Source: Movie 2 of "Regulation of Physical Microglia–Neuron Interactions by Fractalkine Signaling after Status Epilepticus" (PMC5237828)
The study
The authors use two-photon time-lapse imaging in mouse brain, in acute slices and in vivo, to study how microglia behave and physically interact with neurons after experimental seizures or glutamate exposure, and which signals are involved.

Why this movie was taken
Glutamate is applied to slices from untreated mice as a simplified imitation of seizure activity. The slice comes from a CX3CR1 GFP/+ mouse, in which GFP (green) labels microglia; neurons are not labelled. It had previously been exposed to 1 mM glutamate for 10 min. Single panel, no control alongside. By the general methods, slices are 300 µm coronal slices from 3- to 5-week-old mice, imaged 50–120 µm below the surface at room temperature, with stacks of 15 planes 3 µm apart taken every minute; how each stack is displayed is not stated. The printed clock, read as hours:minutes, runs from 00:00 to 01:15 (75 min, about 1 min per frame). Scale bar 50 µm. White arrows were added by the authors.

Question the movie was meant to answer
How do the microglia and their processes behave over time in a slice that has been exposed to glutamate?

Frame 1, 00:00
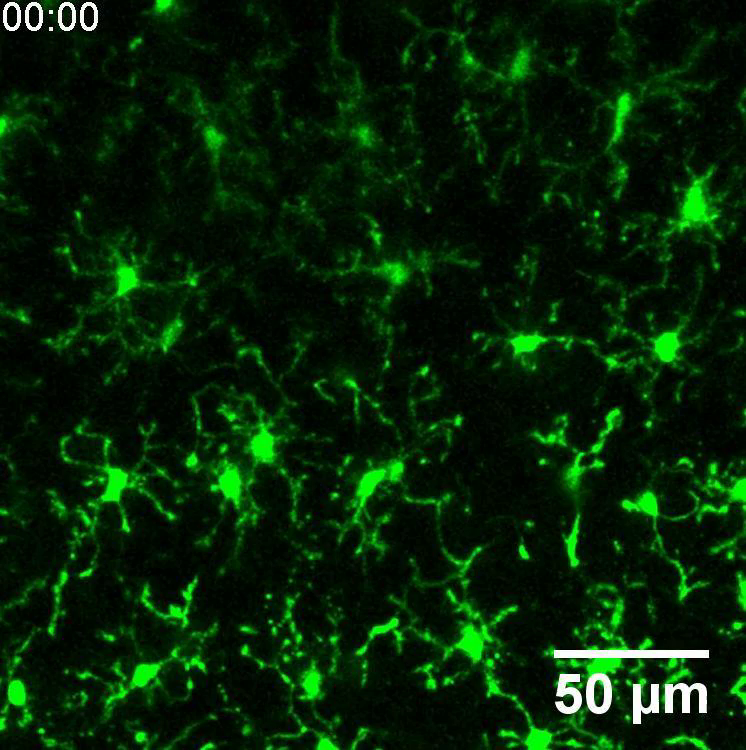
Microglia, the brain's resident immune cells, fill this cortical or other grey-matter field (the region is not stated), each marked by GFP driven from the CX3CR1 locus. One copy of that gene still makes the fractalkine receptor, so signalling from neuronal fractalkine remains possible. The neurons, astrocytes and vessels occupying the dark space between them are unlabelled. In healthy tissue, microglial somata stay largely in place while their branches extend and retract over minutes, sampling synapses and cell bodies. In other work, process tips steer toward ATP or ADP through P2Y12 receptors, and glutamate can trigger such guidance indirectly, by activating neuronal NMDA receptors and causing purine release (PMC5770428). The movie asks whether glutamate changes this surveillance.

At the clock's start the microglia are ramified and spaced into separate territories, with compact somata bearing several branched arms. No glutamate mark is on screen, so these shapes are best read as a starting state rather than a response, although the background describes the slice as already exposed. Some arms are thick or end in swellings, as on the cell in the close-up, and a neighbour's process curves around a dark space that could hold a neuron. Swollen tips might mean active extension, but slicing can also alter microglia, and one frame cannot show movement. No obvious gathering of many processes at one point is evident yet.

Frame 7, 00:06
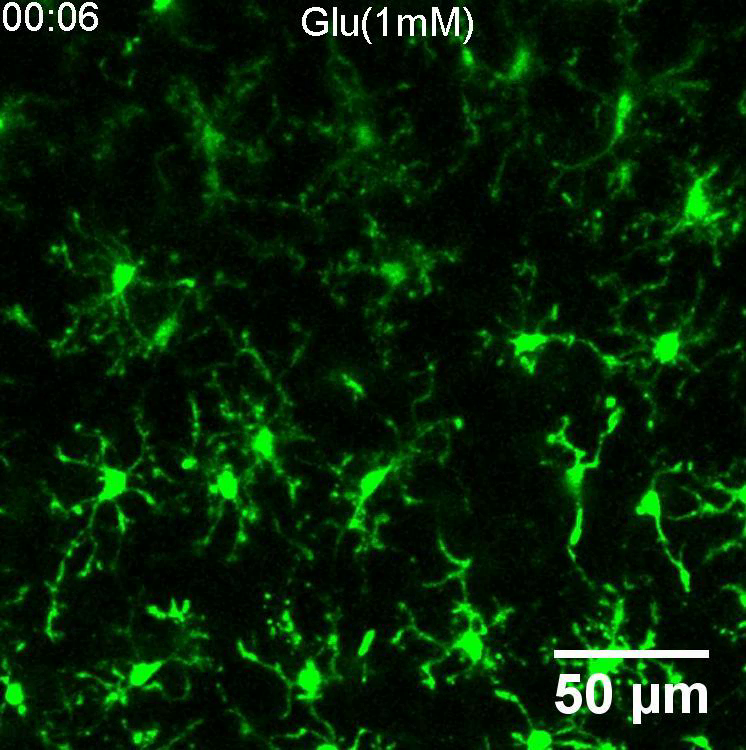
The microglia are surveying: their somata hold position while individual branches are remodelled within minutes, some growing as others withdraw. The glutamate label appears only at 00:05, so the opening minutes serve as a short baseline, although the background describes prior exposure.

In the close-up, the cell with thick arms narrows the swollen end of its lower arm and, from about 00:03, sends a fine thread from it toward the microglia below. Its neighbour pulls in a stubby protrusion beside the soma and by 00:05 has reduced a forked ending to a single bulb, but the thin process curving around the dark space stays in place, so stable and labile branches coexist on one cell. Actin assembly and disassembly probably drive these changes. Much of the remodelling precedes the label, so glutamate cannot be its cause if the label marks onset. Processes show no shared direction or convergence, and any response routed through neuronal NMDA receptors and purine release may need longer.

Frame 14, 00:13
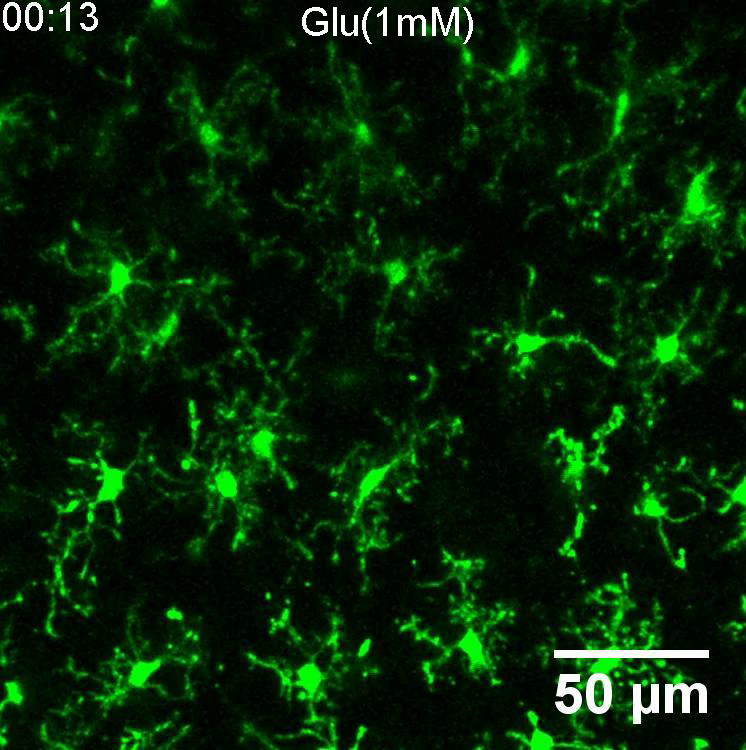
The microglia are shifting from scattered remodelling to more widespread, finer branching, while their somata stay put. From about 00:09, roughly four minutes after the glutamate label appears, the leftmost microglia of the lower group grows short, bulb-tipped side branches along its long descending arm. Microglia near the lower edge also build denser, knobbly arbors. The thick-armed cell changes late, its smooth arms becoming knobbly with short protrusions by 00:12–00:13, and it has lost the thread it had sent toward the microglia below.

Growth is mixed with withdrawal: a fingered process ending above one lower microglia condenses into a small knob. Across the field, thick arms break up into more and smaller pieces without a clear gain in total process length, so this is a redistribution more than net outgrowth. The delay would suit an indirect signal, with glutamate activating neuronal NMDA receptors and released purines driving actin-based growth through P2Y12, but nothing here tests that route. Tissue swelling could also bring different branches into view: the thick-armed cell's soma brightens to about 00:08 and then begins to dim. The tips still do not converge, so any attractant is probably diffuse or not yet focal.

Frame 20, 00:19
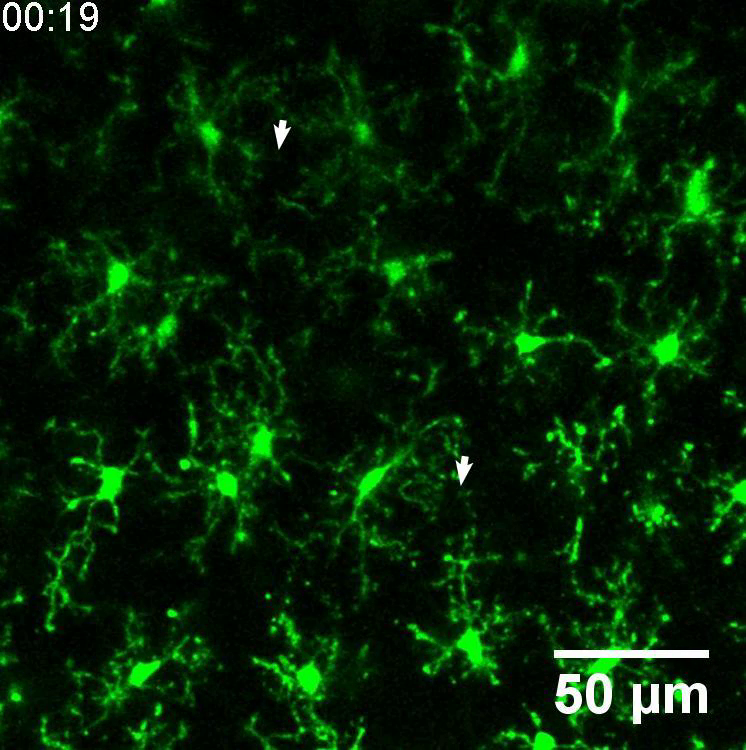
The microglia are now extending thinner, longer branches, and in one place processes from different cells advance into the same gap. The glutamate label ends after 00:15, so it evidently marks a 10 min exposure within the movie; this interval spans its last minutes and the start of washout.

At the lower arrow, the elongated microglia adds fine, hooked branches by 00:17–00:19 while the microglia below sends its tuft upward, though the tips have not met. Such shared direction suggests a local attractant, perhaps purines released by neurons, but the movie cannot identify it. The gap at the upper arrow shows no clear gathering yet.

The thick-armed cell slims and sprouts bulb-tipped twigs. Its neighbour to the right loses its looping process and descending arm by 00:19, leaving a knobbly cluster. The somata of both cells dim over the same minutes, so a shift in the imaged depth, perhaps from tissue swelling, probably accounts for part of this loss, with retraction and resprouting contributing. Most somata stay put, so the response remains largely one of processes.

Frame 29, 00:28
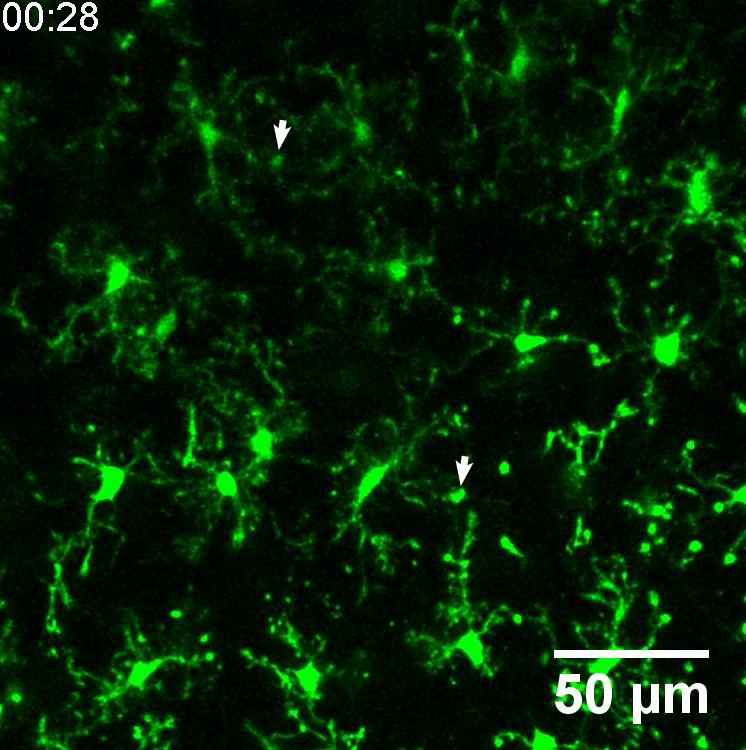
The microglia now focus their process growth on discrete spots, the first clear convergence in this slice. At the lower arrow, fine branches of the elongated microglia fan in from the side while thin twigs from the microglia below climb the gap, both arriving by 00:20–00:22. The fan collapses inward, and from 00:23 a compact knot a few micrometres wide stands there, holding its place within about 2 µm to 00:28. The lower cell's branch draws back to just short of it, so both cells probably took part, though contact is not resolved. At the upper arrow, processes of the two flanking microglia close the dark corridor between them by 00:25 and condense into a fainter spot at 00:26.

The knots form about 8 and 11 min after the glutamate label ends, suggesting a lingering, local cue. In other slices given the same 10 min exposure, such convergence depended on neuronal NMDA receptors containing GluN2A (PMC5770428); purines sensed through P2Y12 are a plausible guide here, but the target is unlabelled.

To the right, rounded bulbs roughly double in number, probably swollen tips of processes crossing the imaged depth, though shed fragments cannot be excluded. Somata stay put.

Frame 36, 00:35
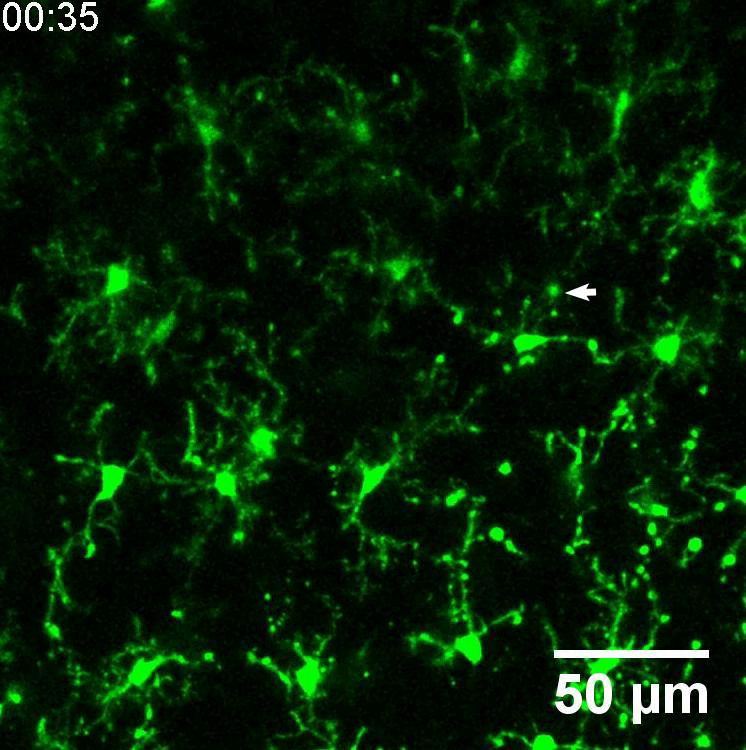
The microglia start a new convergence while an earlier one disperses, so some of the cues they follow seem local and short-lived. At the new arrow, above a small microglia whose straight arm runs to its neighbour (not the thick-armed cell followed earlier), the site is nearly empty at 00:30. Fine, bead-tipped processes fan into it by 00:32–00:33, condense into a compact knot by 00:34 and are brightest there at 00:35. Short branches rise from the straight-armed cell, and a faint thread descends from a microglia above, so two cells probably contribute, though their meeting is not resolved. Such quick inward collapse suits tips climbing toward a point source, perhaps purine release from a neuron.

The faint upper spot fades from 00:29 and is gone by about 00:31, so it lasted only some four or five minutes, as if its cue had lapsed. The lower knot persists and elongates, while the branch climbing toward it becomes beaded without losing its tip, which suggests thinning rather than withdrawal. A nearby bulb rounds up but keeps a tail, favouring a swollen process tip over a shed fragment. Somata stay put 20 min after glutamate ended.

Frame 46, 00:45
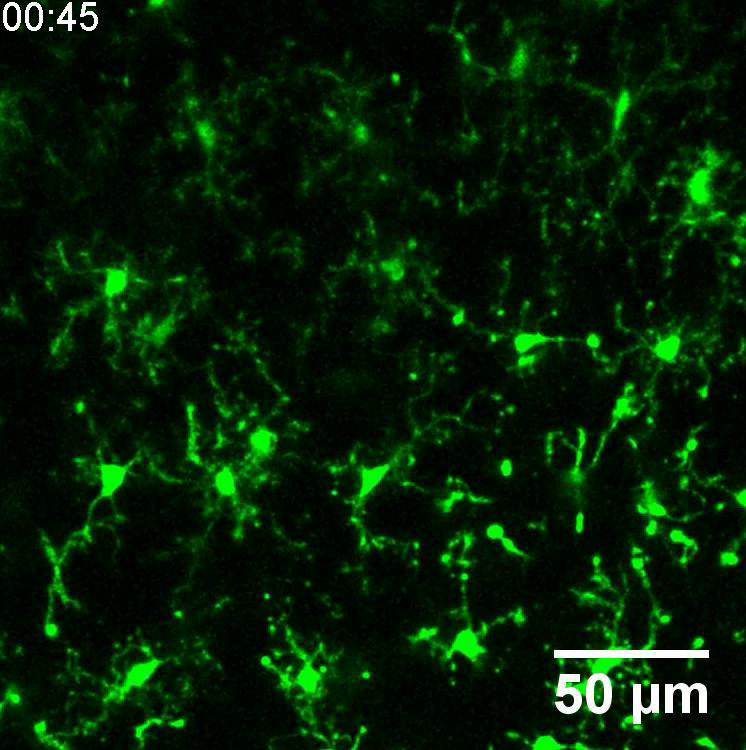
The microglia dismantle the newest convergence. The knot above the straight-armed microglia dims steadily from 00:36 and is only a faint strand by 00:43, about nine minutes after it formed, as expected if a brief cue, perhaps a purine pulse, was released and cleared, although drift out of the imaged depth could also dim a small knot. The lower, longer-lived knot does not disperse. It stays bright, spreads a few micrometres toward the elongated microglia and sends out side branches by 00:45, so it has probably become a swollen process ending. The beaded branch climbing toward it loses about 8 µm from its tip between 00:41 and 00:45, which is withdrawal.

Elsewhere remodelling continues. A knobbly process on the right condenses into a thick head with a straight, thin tail reaching toward the fork of the thick-armed microglia by 00:42–00:43. The tail follows the line of that cell's own earlier arm, so it may be the same arm with its base out of view. Below, the same cell's lower arm collapses from a small fork into a smooth rod. One round bulb on the right elongates into a tailed form, again favouring living process tips over fragments. Somata stay put, 30 min after glutamate ended.

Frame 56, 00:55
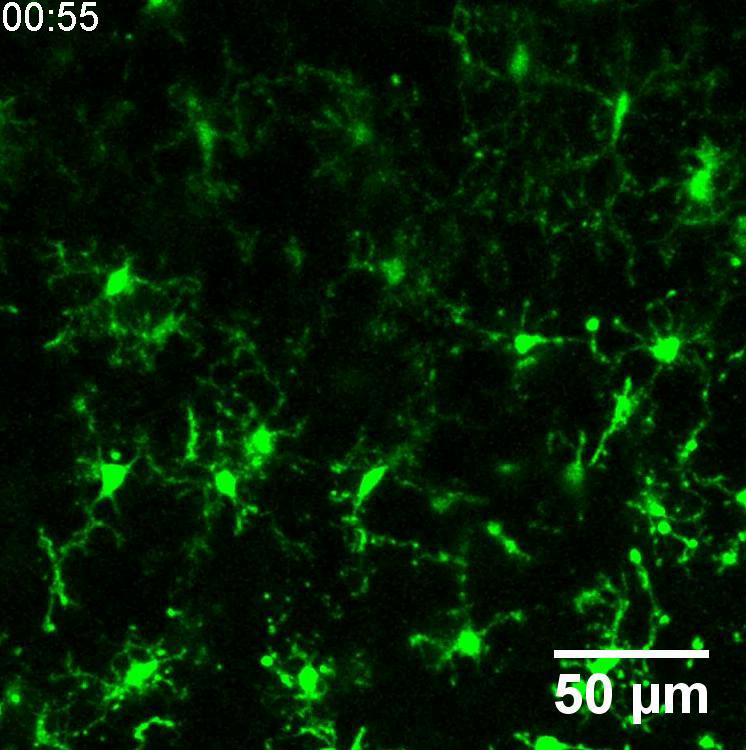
The microglia are back to scattered remodelling, with no compact new multi-cell knot, which suggests that strong local cues are now rarer, 40 min after glutamate ended. The old lower knot stays bright and appears joined to the elongated microglia by a thin process, so it now looks like an ending of that cell rather than a passing gathering. The same cell's lower branch lengthens as a beaded process toward the ascending branch of the microglia below, and by 00:52–00:53 the two nearly meet; that branch still stands, so its earlier withdrawal was partial.

On the right, the bulb between two microglia stretches from 00:47, and by 00:50 its bright swelling lies about 5 µm to the side, trailing a process. Nearby, a clustered process sends out thin radiating twigs by 00:50. Both fit actin-driven movement in living tips. Conversely, the lower arm of the thick-armed cell, already a smooth rod, shrinks to a dot by 00:47 while its soma is, if anything, brighter, so retraction is likely. The thin tail above still stops short of that cell's fork.

Many neighbouring processes and the old knot dim together at 00:54, more likely a focal shift than simultaneous withdrawal. Somata hold position.

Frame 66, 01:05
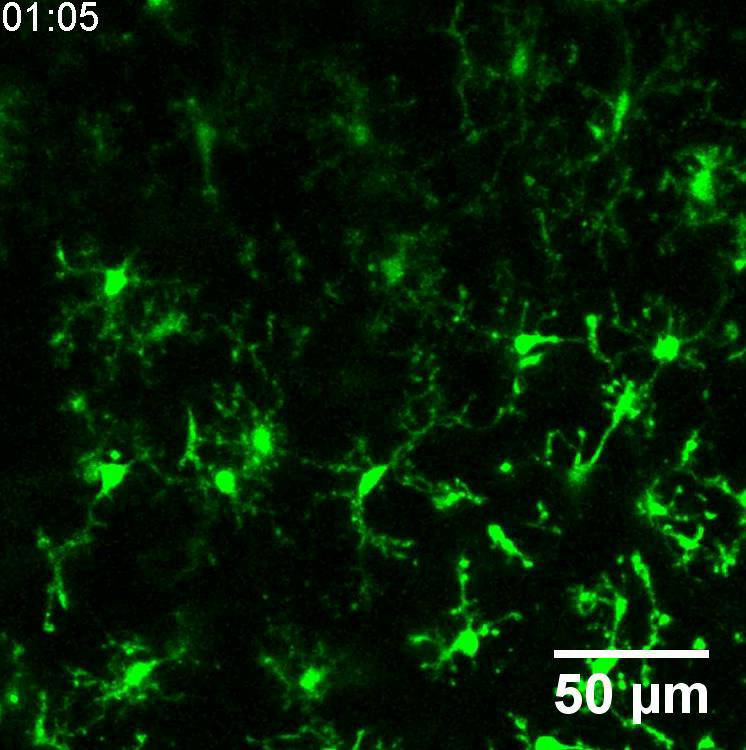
The microglia keep remodelling their arbors without forming new multi-cell knots, 50 min after glutamate ended. The straight tail from the thick head joins the fork of the thick-armed microglia at 01:00–01:02 and remains joined at 01:05. That cell's soma, dim for much of the preceding half hour, brightens sharply at 00:58 as the imaged depth recovers, so the join is more likely its own arm returning to view than a new encounter between cells. The head also sprouts short fingers, which looks like real growth.

The elongated microglia reorganises its arbor. Its lower branch withdraws from the near-meeting with the ascending branch below, which thickens and shortens by about 6 µm by 01:04. Its upper branch becomes a fine process nearly meeting beads that descend from the microglia above and arching toward the straight-armed microglia, though part of that gain may be refocusing. The old knot beside it persists. Near the lower right, a process curls into a ring a few micrometres wide by 01:02, perhaps wrapping an unlabelled structure.

Processes dimmed at 00:54–00:57 recover by 00:58, supporting the focal shift. Somata hold position.

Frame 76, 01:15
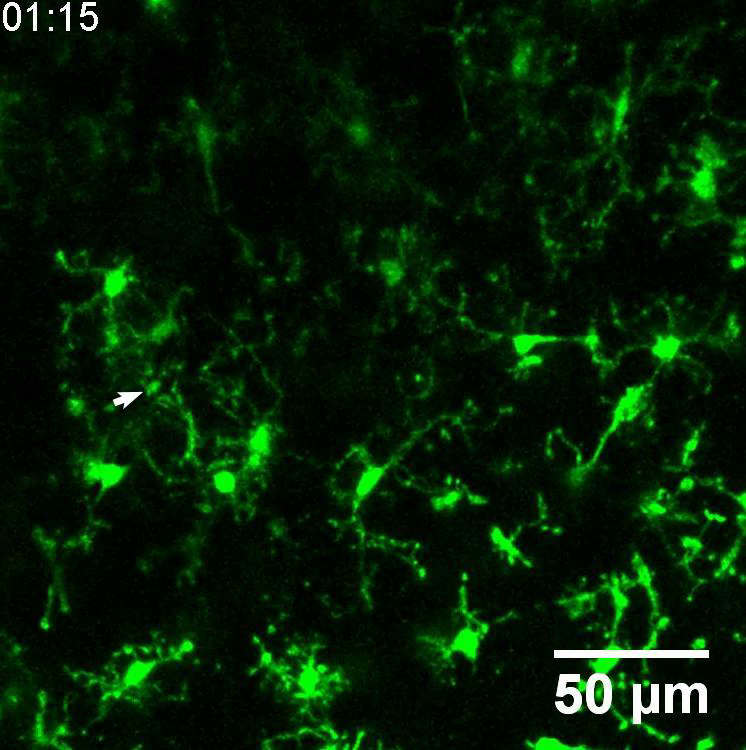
The microglia start another local convergence an hour after glutamate ended. In the left-hand group, the gap at the new arrow is nearly empty at 01:05. The upright process below it gains a curved, branching fan leaning into the gap, beads appear nearby by 01:12–01:13, and the fan closes into a small, compact spot at 01:14–01:15. Fine branches also hang down from the microglia above, so two cells probably contribute, though contact is unresolved and the movie ends before the spot's fate is known. Such late recruitment suggests that local cues, perhaps purines, still arise after washout, but surveillance could also bring tips together.

The thick-armed cell's arm stays joined to its fork even as its soma dims again, which fits a continuous process. The elongated microglia's upper branch thickens and forks while its fine arch toward the straight-armed cell breaks up, and the ascending branch below shortens by another 6 µm or so. The old knot beside them still stands, some 50 min after it formed. The small ring is joined by a second loop, then flattens into a tuft at 01:15. A smooth rod sprouts side twigs from about 01:06, so it is a living process rather than debris. Somata still hold position.

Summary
Microglia keep their somata nearly in place and survey grey matter by growing and withdrawing branches, probably through actin turnover. From 00:00 to 00:05 they remodelled without a shared direction. The glutamate label ran from 00:05 to 00:15, and from about 00:09 thick arms gave way to finer, beaded side branches with no clear gain in total process length.

After the label ended, processes from neighbouring cells fanned into discrete spots and collapsed into compact knots. The first knot stood by 00:23 and never dispersed: it became a branched, swollen ending, apparently joined to the elongated microglia, and was still there at 01:15. A fainter one appeared at 00:26 and was gone by about 00:31. A third condensed by 00:34 and faded to a strand by 00:43. Single branches kept remodelling, and another spot formed at 01:14–01:15 in the left-hand group.

In other slices given 10 min of 1 mM glutamate, such convergence depended on neuronal NMDA receptors containing GluN2A, and purines acting on microglial P2Y12 are the proposed link (PMC5770428). The timing and focal targets fit that route, but neurons, purines and receptors were not visible here. Ramified cells persisted, although visible process length fell by about a quarter as the signal also faded.

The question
Partly answered. Microglia remained ramified and kept remodelling, and processes, apparently from neighbouring cells, repeatedly converged on small spots. The clearest sequences are 00:20–00:23 and 00:32–00:35; two of the first three knots then dispersed. The 01:12–01:15 event is caught only as it forms. Convergence was local and asynchronous, with little soma movement.

The movie does not establish that glutamate caused it. The baseline is only about five minutes and there is no untreated slice. In the paper's IL-1β movie the authors mark no convergence in about 31 min before the cytokine, which suggests spontaneous events are uncommon, but it is one slice and an absent arrow is not a count. Slicing injury remains possible. The label shows exposure within the movie, although the background describes it as earlier. With neurons unlabelled, contact cannot be judged here; in the paper's dual-label movie a knot sits on a dendrite.

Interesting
1. Convergences differ in lifetime: about five minutes, about nine, and over fifty; the one on a labelled dendrite in the companion movie lasted about eighteen. The persistent knot may be a different outcome, a process swelling and settling after it converged. Moderately sure, since focus drift affects small knots. Test with an extracellular ATP sensor, labelled dendrites and P2Y12 block.

2. Rounded bulbs in the lower right rose from about nine to nearly thirty around 00:31–00:35, then fell back to about a dozen by the end, with no such rise in the left-hand group. Some elongated or grew tails. They could be swollen living tips, or local stress. Fairly sure they increased, less sure of the cause. Test with finer z-sampling, a membrane label, a calcium reporter and a death dye.

3. A process seemed to bridge a thick head and a dim fork from about 01:00. The fork belongs to the thick-armed cell of 00:00, whose own arm ran along the same path, and that cell's soma came sharply back into view at 00:58. The bridge is therefore probably its own arm refocusing rather than a new encounter. Moderate confidence; sparse multicolour labelling would show ownership.

